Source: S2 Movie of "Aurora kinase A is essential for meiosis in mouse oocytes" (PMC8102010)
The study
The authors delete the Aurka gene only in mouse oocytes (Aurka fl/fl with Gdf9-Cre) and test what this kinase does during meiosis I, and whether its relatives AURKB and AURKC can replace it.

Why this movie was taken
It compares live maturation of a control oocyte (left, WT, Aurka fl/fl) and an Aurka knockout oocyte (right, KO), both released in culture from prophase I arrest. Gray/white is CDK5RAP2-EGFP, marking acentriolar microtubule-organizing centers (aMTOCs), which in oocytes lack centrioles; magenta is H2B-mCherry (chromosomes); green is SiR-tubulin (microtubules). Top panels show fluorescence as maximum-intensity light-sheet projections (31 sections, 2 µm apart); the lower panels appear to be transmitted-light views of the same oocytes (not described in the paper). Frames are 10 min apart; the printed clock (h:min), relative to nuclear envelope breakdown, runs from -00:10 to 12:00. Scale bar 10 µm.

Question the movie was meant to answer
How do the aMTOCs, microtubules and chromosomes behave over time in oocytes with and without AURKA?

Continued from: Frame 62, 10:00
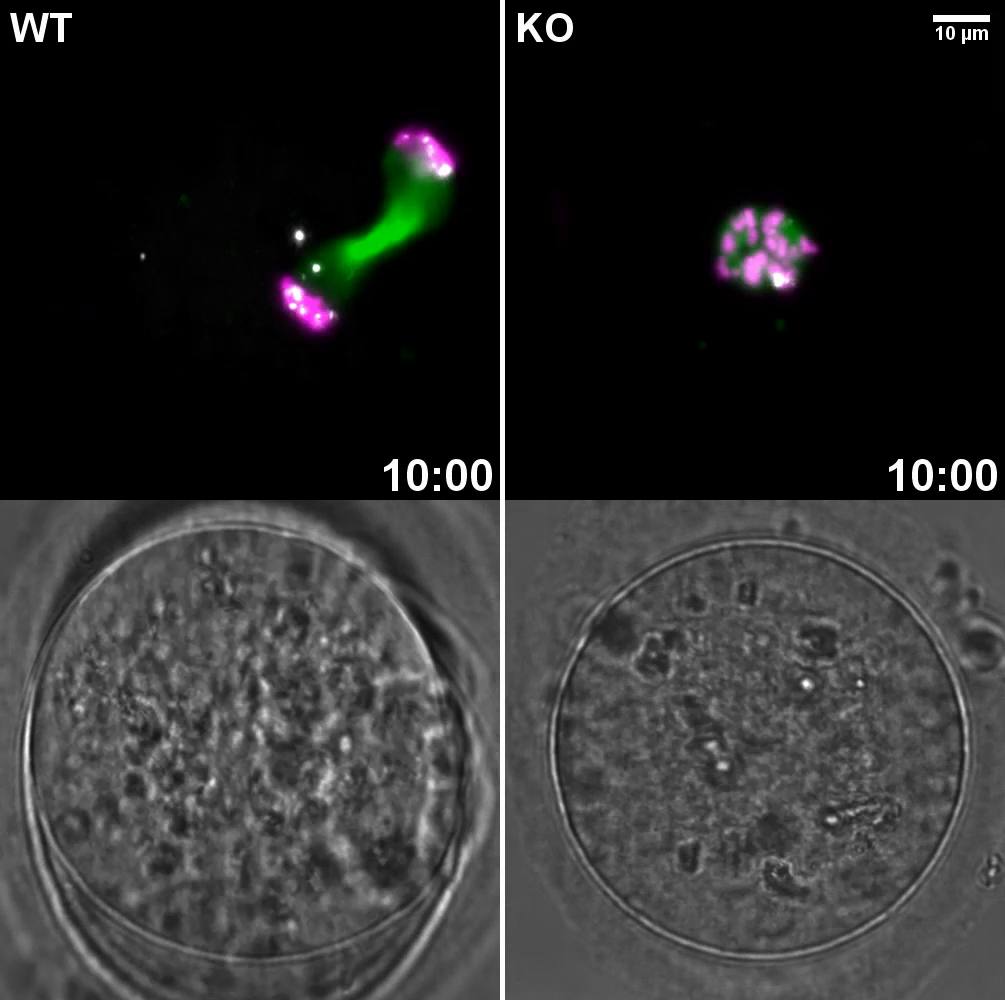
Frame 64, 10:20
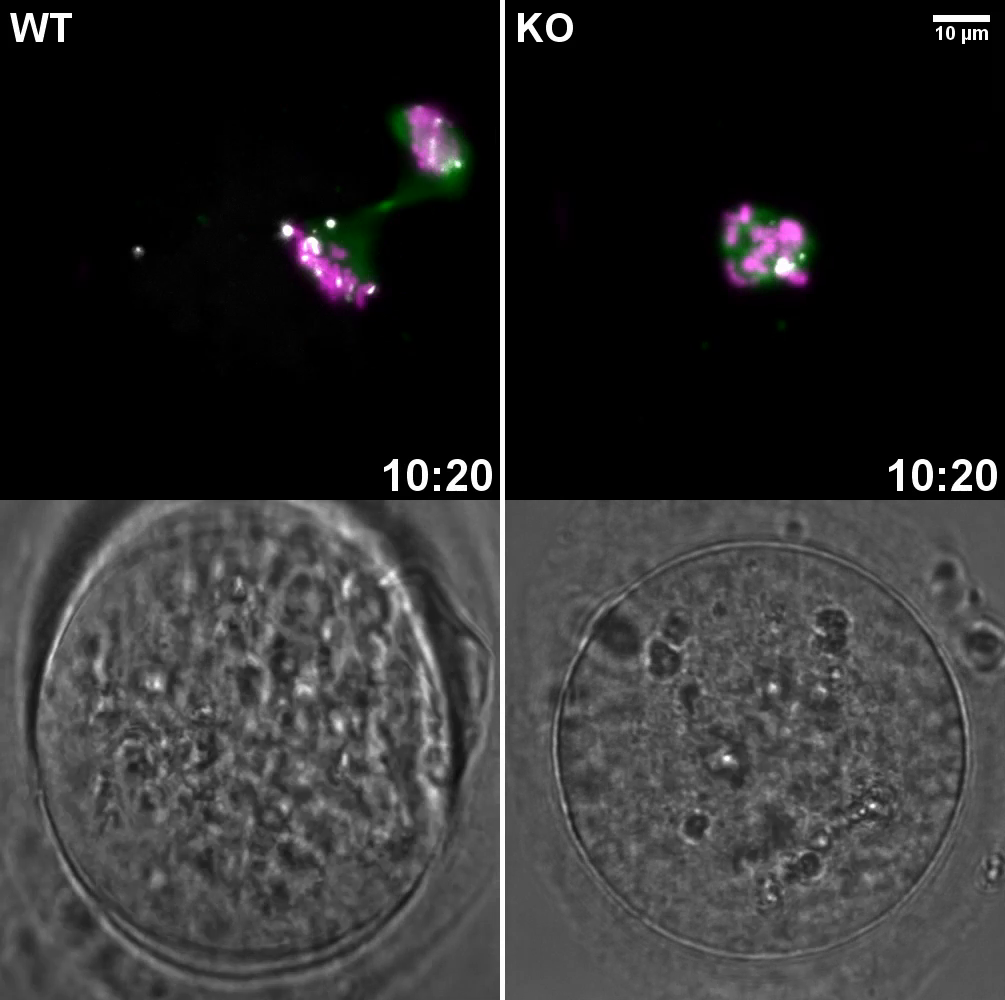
The control oocyte is finishing probable cytokinesis: its midzone microtubules are squeezed from about 5 µm to a strand only 1-2 µm across, midway between the homolog groups. This fits an actomyosin ring closing onto a midbody. SiR-tubulin dims in both half-spindles as they spread toward the chromosomes, suggesting disassembly of the central spindle. The homolog groups now lie about 28 µm apart instead of 33 µm, through relaxation or tilting. Transmitted light shows a bulge beyond the cortex beside the peripheral homologs, probably the forming first polar body; complete membrane closure is not resolved.

The retained inner homologs spread from about 12 to 19 µm across and partly resolve into separate bodies, perhaps the start of reorganization for meiosis II. A cytoplasmic aMTOC now touches their edge, consistent with recruitment to the retained spindle.

In the knockout, a bright small CDK5RAP2 focus stays 4-5 µm from the main aMTOC from 10:10, and a fainter one lies about 8-10 µm away. They may be shed fragments or newly grown foci, but neither forms an opposing pole, and chromosomes only rearrange.

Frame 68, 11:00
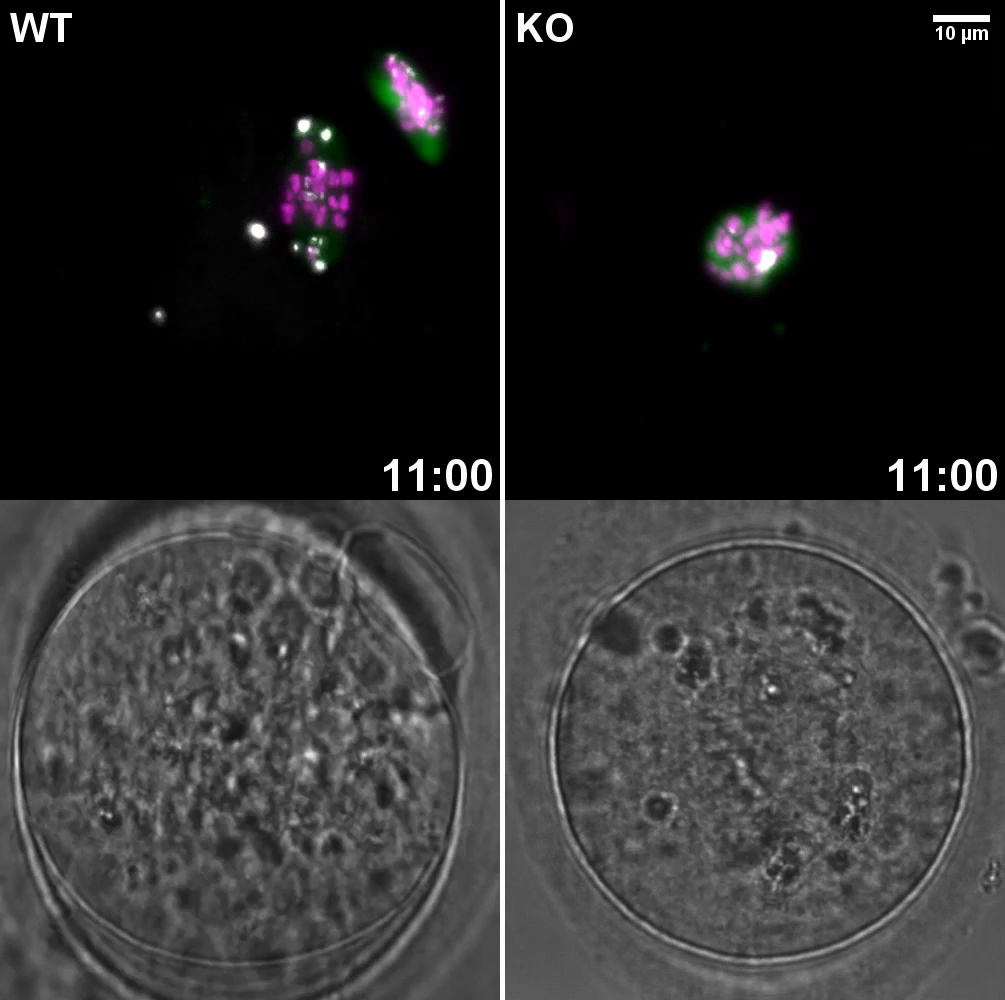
The control oocyte finishes meiosis I and assembles a meiosis II spindle without decondensing its chromosomes. The midzone strand is faint at 10:30 and undetectable by 10:40, and transmitted light now outlines a separate first polar body beside the cortex. Its homologs keep a microtubule mass about 20 µm long.

The retained chromosomes string along microtubules, which form a bipolar spindle about 30 µm long by 10:40. Chromosomes then gather into a loose central belt by 11:00, with a stray still near each pole, as the spindle shortens to about 27 µm or tilts. CDK5RAP2 foci cap both ends, some remaining centrally. Inherited microtubules and dispersed aMTOCs, with rising CDK1 activity, probably make this far faster than in meiosis I. The cytoplasmic aMTOC touching the chromosomes at 10:20 stays outside the spindle, so that contact was not lasting recruitment.

In the knockout, the small focus nearest the main aMTOC is no longer distinct, probably rejoined or hidden, but another small focus persists 7-8 µm away. Fragments can thus lie apart without organizing a pole, and the oocyte remains in a meiosis I-like state without segregation.

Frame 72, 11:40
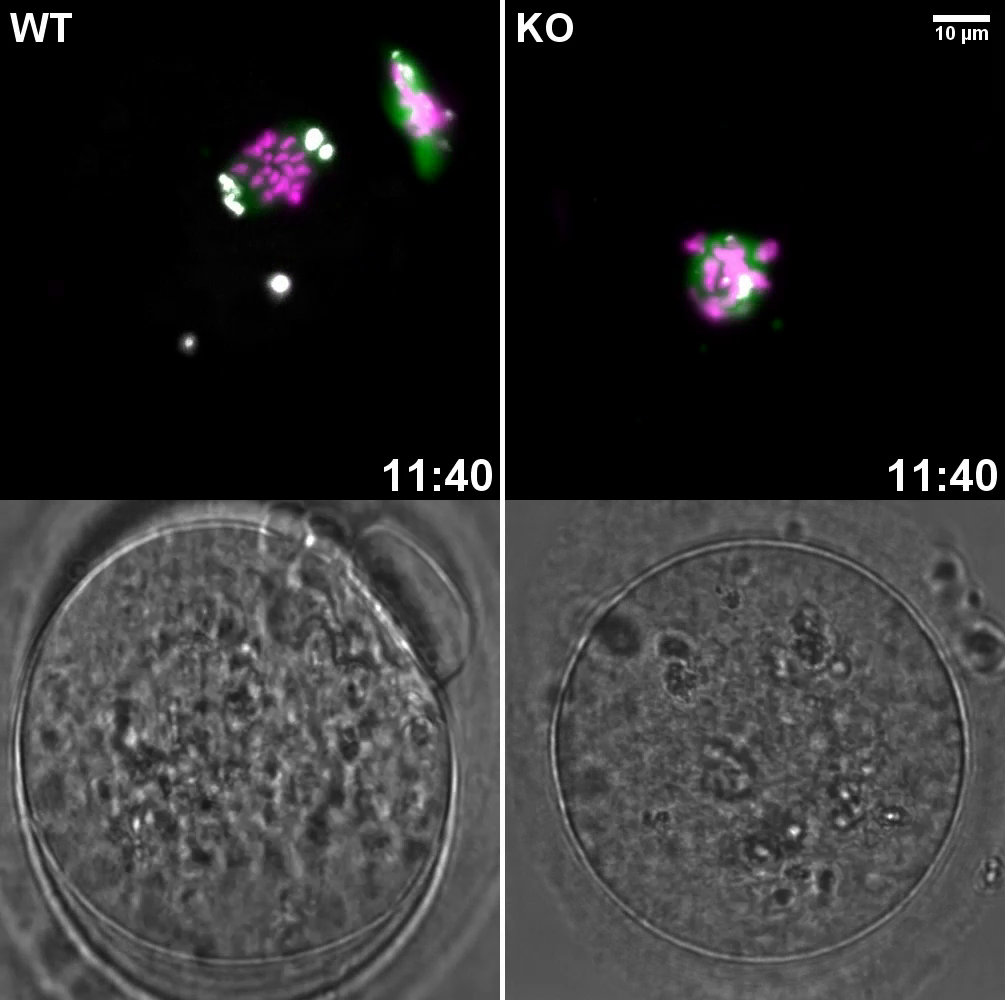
The control oocyte is refining its meiosis II spindle poles. At the inner pole, scattered CDK5RAP2 foci form an arc by 11:20, a ring-like cluster by 11:30 and a compact bar by 11:40; foci among the chromosomes disappear, probably as dynein carries them poleward. The stray chromosome near this pole rejoins the others by 11:30. Many small separate bodies occupy a broad central band, with no sister separation, consistent with approach to metaphase II. The poles move from about 24 to 18 µm apart while the spindle turns roughly 60°. The polar body barely moves, so the spindle turns within the oocyte; tilt may explain some shortening. A cytoplasmic aMTOC meets the inner pole in projection at 11:20 but is clear by 11:30, so closeness alone does not ensure capture.

In the knockout, a few chromosomes protrude from the microtubule mass by 11:40. One large aMTOC still dominates, with two small CDK5RAP2 foci about 3 and 9 µm from it. Some CDK5RAP2 material thus separates without AURKA, but neither opposed poles nor segregation follow.

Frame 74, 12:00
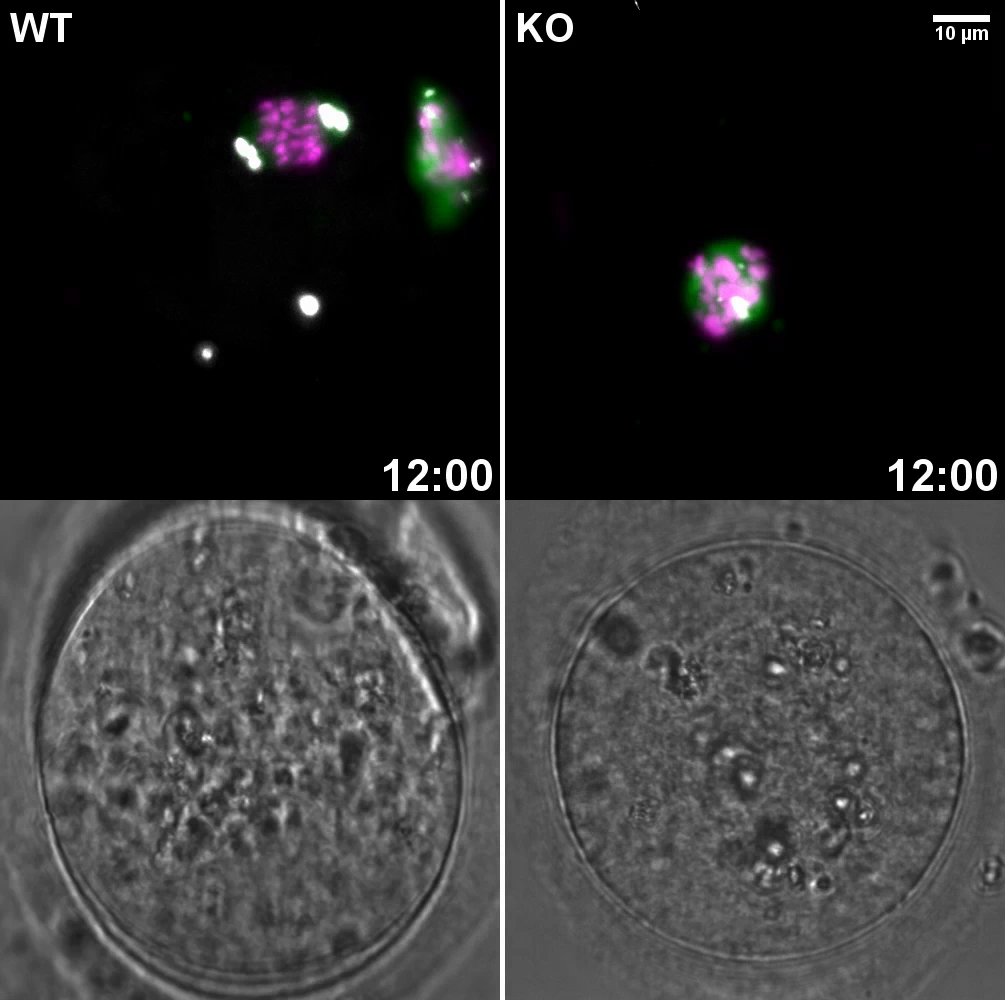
The control oocyte now reaches a metaphase II-like arrangement, the stage at which mouse eggs are known to arrest. Its many small chromosomes pack from a broad band into a compact belt about 10-11 µm deep, with no sister separation. The two CDK5RAP2 bodies at one pole join by 11:50, and the opposite pole stays a compact bar, probably through dynein focusing. The poles lie about 16 µm apart, slightly closer than before. The spindle moves about 7 µm toward nearby cortex in projection, while the polar body shifts another way, so oocyte rotation alone does not explain it. Two cytoplasmic aMTOCs remain unincorporated.

In the knockout, the protruding chromosomes draw in toward one rounded microtubule mass, with a single dominant aMTOC, at least two tiny satellite foci and no polar body. In this oocyte, AURKB and AURKC, if active, do not restore extensive aMTOC dispersal or a bipolar spindle, in line with other work in which their overexpression did not rescue AURKA loss (PMC11461192). Condensation, microtubule assembly and chromosome movement persist, but division fails; one cell pair cannot show how consistent this is.

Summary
Mouse oocytes lack centrioles, so they build the spindle from acentriolar MTOCs and microtubules that form around chromosomes. In the control, small aMTOCs and microtubules gather at the chromosomes by 00:10. The large aMTOC docks on the microtubule ball and breaks up by 01:40. The ball elongates by 02:30, and its aMTOC foci sort toward two ends from 03:10, then consolidate into two poles that are clear at 08:30. Homologs separate at 08:50, the midzone narrows steadily from 09:20 to a strand by 10:20, and a first polar body is outlined by 11:00. A metaphase II-like spindle stands at 12:00.

In the knockout, chromosomes condense, but microtubules become detectable only at 00:50-01:00, beside the aMTOC. They grow into a ball that probably pushes the chromosomes into a rosette. The aMTOC stretches and splits into two foci about 6 µm apart (03:10-04:20), which come together by 04:40. One dominant body then persists, with tiny satellite foci up to about 10 µm away. Two opposed poles, homolog segregation and a polar body never appear by 12:00.

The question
The movie answers descriptively and clearly for these two oocytes. With AURKA, aMTOCs disperse, sort and form two poles, and homologs segregate (01:40, 03:10, 08:30, 08:50). Without it, one main aMTOC persists, microtubules form late in a rounded mass, and chromosomes rearrange without dividing (03:10, 08:30, 12:00). AURKB and AURKC, if active, do not compensate here.

The causal answer from this movie is only partial. One cell per genotype cannot show how consistent this is. A companion movie of the study helps: a knockout oocyte given AURKA back builds a bipolar spindle and divides, while those given AURKB or AURKC do not. The movie cannot tell whether failed fragmentation causes the missing bipolarity or whether AURKA also acts directly on microtubules. Sensitivity and projection limit detection of sparse microtubules and small fragments.

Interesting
1. The knockout has almost no cytoplasmic CDK5RAP2 puncta even before breakdown (-00:10), while the control has many. AURKA may shape the aMTOC population during prophase arrest or oocyte growth. My confidence is low, because reporter expression could differ. Stain endogenous pericentrin in uninjected oocytes, and inhibit AURKA acutely in arrested ones.

2. The control's large aMTOC breaks up only after reaching the microtubule ball (00:40-01:40). Chromatin or microtubule proximity may trigger dispersal. The order is clear in this cell, but contact may not be enough: in the AURKA-rescued oocyte of the companion movie, a large aMTOC stays whole in the cytoplasm until 04:40, docks at 04:50 and joins a pole as a compact body. Image many oocytes at shorter intervals, with nocodazole or with KIF11 or dynein inhibition.

3. The control's compact poles fragment at anaphase I (08:50) and re-form by 11:40. Pole material may loosen as CDK1 falls and cohere again as it rises. I am confident of the fragmentation, but not of its cause. Inhibit CDK1, PLK1 or AURKA around anaphase, and measure CDK5RAP2 turnover by FRAP.

